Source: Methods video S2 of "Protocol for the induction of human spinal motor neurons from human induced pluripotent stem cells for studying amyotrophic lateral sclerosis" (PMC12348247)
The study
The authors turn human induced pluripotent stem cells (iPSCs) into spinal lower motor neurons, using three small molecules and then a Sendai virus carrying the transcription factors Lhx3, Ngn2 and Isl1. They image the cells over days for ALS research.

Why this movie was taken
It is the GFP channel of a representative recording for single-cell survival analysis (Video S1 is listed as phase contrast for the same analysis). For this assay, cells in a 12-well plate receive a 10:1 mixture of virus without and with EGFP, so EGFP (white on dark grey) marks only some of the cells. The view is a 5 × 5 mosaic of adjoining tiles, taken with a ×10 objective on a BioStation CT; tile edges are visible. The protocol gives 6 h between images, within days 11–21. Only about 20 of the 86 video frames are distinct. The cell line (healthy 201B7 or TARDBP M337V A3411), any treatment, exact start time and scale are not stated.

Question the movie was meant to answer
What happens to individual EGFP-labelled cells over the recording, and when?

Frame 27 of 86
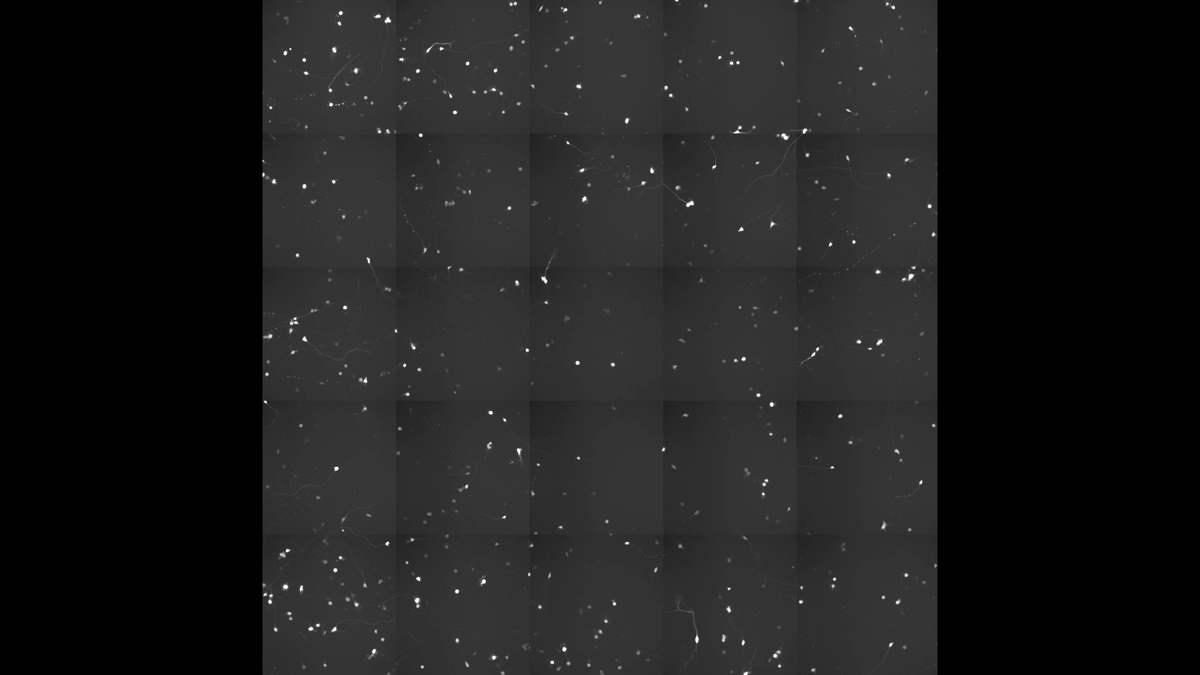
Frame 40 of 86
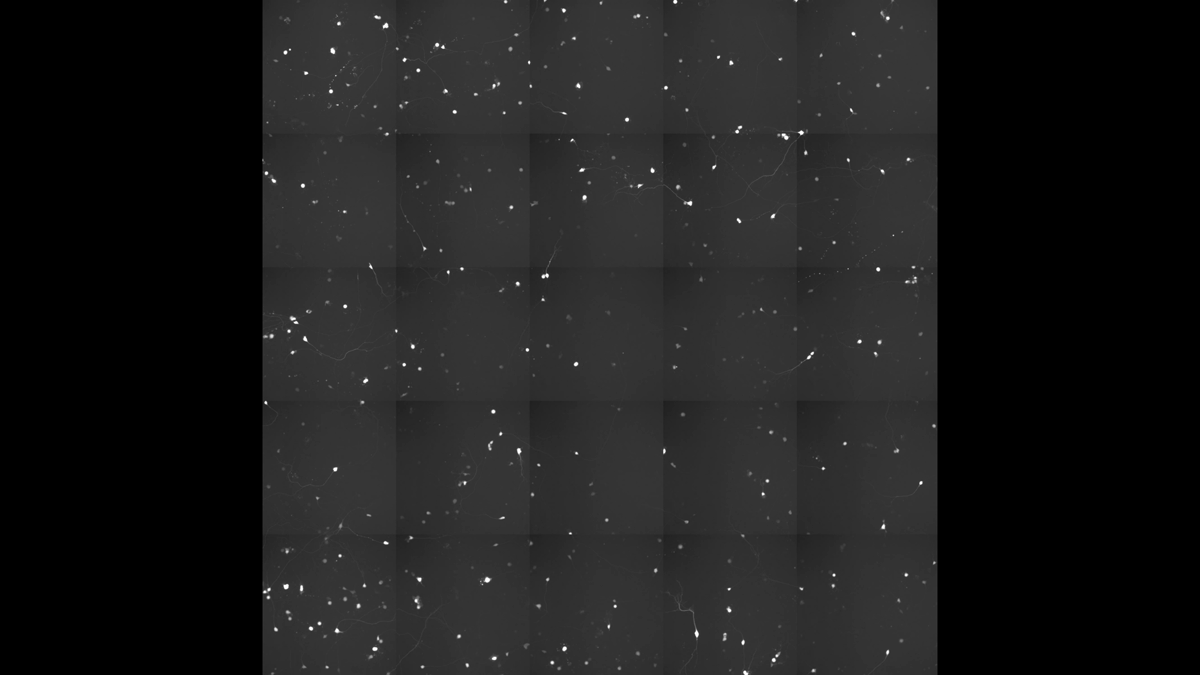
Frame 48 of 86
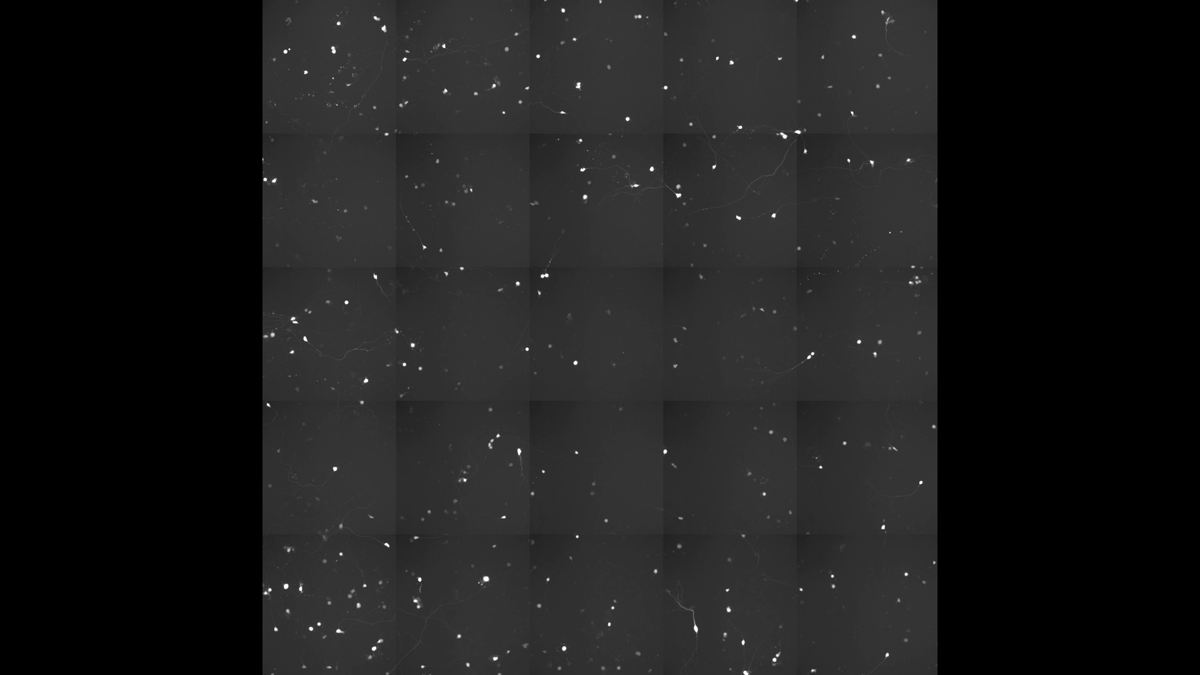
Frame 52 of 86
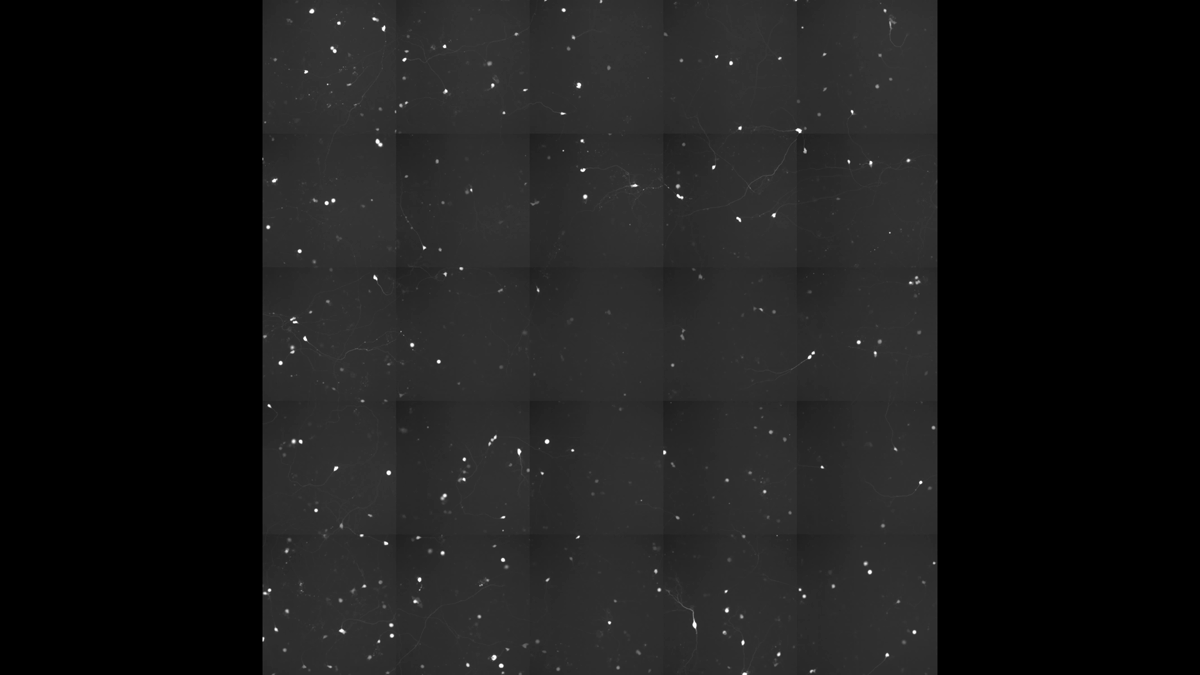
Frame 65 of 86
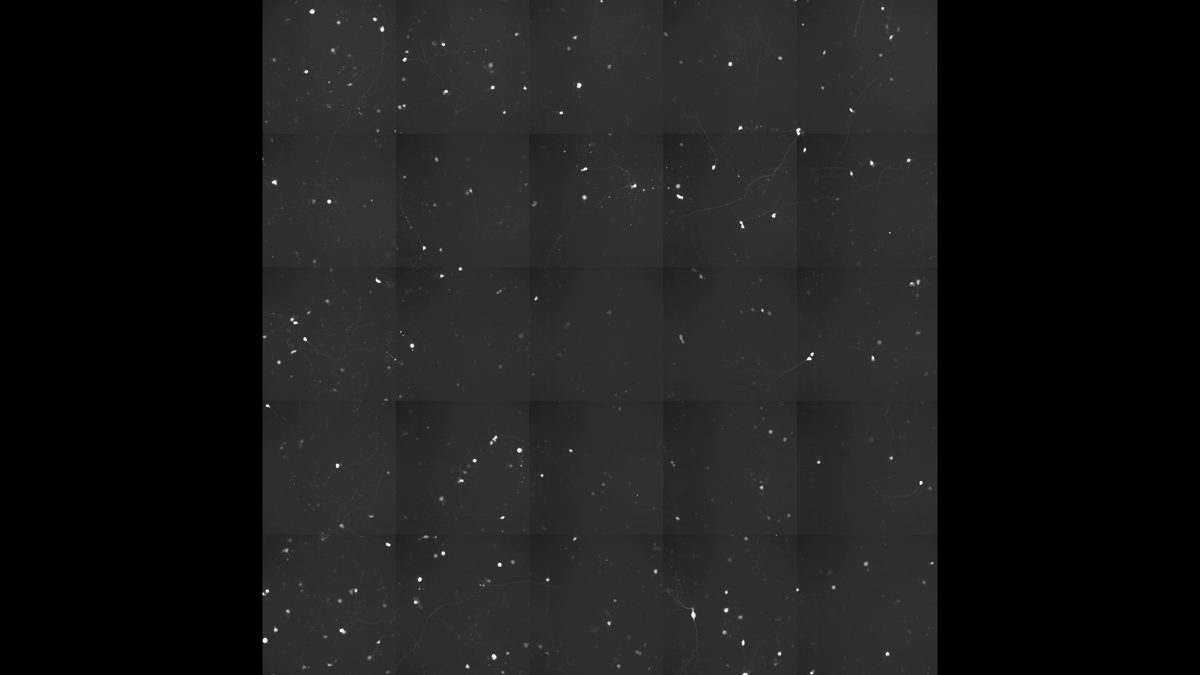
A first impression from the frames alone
Soma survival after axon beading ranges from one acquisition to at least six. Frames and earlier notes: the edge neuron loses its soma one acquisition after its axon beads, and the branched upper-right neuron loses its soma two acquisitions after beads are seen. The tapered neuron is round with beads beside it at frame 58 and its soma is still bright at frame 82 (six acquisitions, nominally 36 h). The curved-axon neuron beads by frame 65 and keeps a bright round soma to frame 82 (nominally 24 h). Established knowledge: axon degeneration and soma apoptosis can use separate programs. Inference: the long-lived axonless somata may form a distinct group in which axon loss does not commit the cell body to prompt death, which would make soma counting a poor measure of neuronal failure.

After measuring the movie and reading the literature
Bright cell bodies outlast their broken axons
In 15 labelled human motor neurons whose axons broke into beads, the cell body kept its green label for anywhere from about 6 to 48 hours afterwards, but nothing in this recording shows whether the lasting cell bodies were alive, and three of the ten losses fell in one burst that looks like a medium change.

The main question, whether the lasting cell bodies are alive, cannot be tested here. There is no death marker, and phase contrast of the same field is too coarse to score viability.

The timing itself holds in 4 of 4 named neurons. Of 20 acquisitions, the edge neuron loses its soma one after its axon beads, and the branched neuron two. The tapered and curved-axon neurons are still bright at least six and four later. The match to the first reader's cells is by position and timing. In 15 neurons scored by eye, ten completed lags run from one to eight acquisitions and five are censored. One constant loss rate, about 0.22 per 6 h, roughly fits, so no separate long-lived group is needed; two groups are not excluded.

What the lag means is open. The soma becomes rounder as the axon beads in 10 of 15 cells, clearly in 7. In 5 of 15 it does not, and in both long completed cases the soma stayed elongated for at least two more acquisitions. So axon and soma change together in many cells, but not in all.

Across the field, round bodies without neurites disappear faster than neurite-bearing ones in ordinary intervals: 78/880 against 22/616 early and 29/355 against 7/143 late. These were not followed back to a beading event. Some axon beads keep EGFP for long, clearly 2 of 8 examined, while others fade. Retained label is therefore not proof of life, and published work with a death sensor says fluorescent debris often persists for days.

Losses are uneven. At acquisition 12 to 13, 40 of 157 EGFP bodies vanish (25% against about 6% elsewhere), and 28 of 70 round ones. Background falls over these acquisitions. Three of ten completed lags, including both long ones, end there; seven do not. A medium change is likely, since the protocol schedules them in this window, but the movie does not mark it. The paper's survival curves step near 60-66 h; a shared cause is inference.

Best reading, about 50%: beading is part of a neuron-wide decline, and EGFP loss then depends partly on how long the body holds label and attachment. Live axonless somata remain possible, about 20%. The source passages and Fig. 4 give neurite length and soma survival separately, with no per-cell order. Nearest known work already warns that cell-body counts miss neurite loss and that label outlasts death. What is new is only the set of lags in this one field. A permeability dye and logged medium changes would decide it.

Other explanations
1. Live axonless somata as a distinct group (first reader's idea): about 20%. For: steady bright bodies for 24-36 h (2 of 4 named), beading ahead of rounding in the 2 long completed cases. Against: one constant loss rate roughly accommodates the 15 lags; round bodies have about twice the loss rate. Not excluded.
2. Handling sets the lag (medium exchange removes loose bodies): about 20% as the main cause of the long completed lags. For: 28/70 round bodies lost at a12->a13; both long completed lags end there; protocol schedules exchanges in this window. Against: 7 of 10 completed lags end at ordinary intervals; the exchange is inferred.
3. Wrong soma assigned to an axon: about 10% overall. One pair (680,197) was left out for this; (545,275) is a touching pair still in the set.
4. Exit from field or focus: edge neuron only; a phase-bright cluster remains at the site, which does not settle it.

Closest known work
Nearest, opened: PMC8421388 (GEDI death sensor, passages). Same: longitudinal EGFP imaging of single neurons, fluorescent debris that often persists for days after signs of death, human scoring errors. Differs: no axon-bead-to-soma lag.
PMC6026021 (human iPSC motor neurons, CL-Quant, passages opened). Same: neurites and cell bodies tracked separately, with states where only cell bodies are maintained. Differs: factor withdrawal, no bead-to-soma lag in the passages read.
PMC11686342 (laser axotomy in human i3Neurons, passages opened). Same: axon degeneration precedes soma death, 84% die. Differs: injury, mitochondrial markers.
PMC5363292 (Sendai Lhx3-Ngn2-Isl1, passages opened): EGFP cells disappear over time; no axon order.
PMC8295901, PMC12846840: search listing only.
Left as new: only the per-cell lags in this one recording (1 to 8 acquisitions, 15 neurons).

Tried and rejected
Tapered pair (810,357) and curved axon (307,340) as the named cells: neither loses its axon through a20. (680,197): two touching somata. Phase grey level as a viability score: no usable contrast. 'Beading and rounding always coincide': rejected, 5 of 15 fail. Bead EGFP persistence as a general rule: rejected, clear in 2 of 8. Two-mode lag test: not run, n=15 with 5 censored. Hazard script crashed and then printed nothing; values come from a check. Dense neurite movie as a repeat: not traceable.

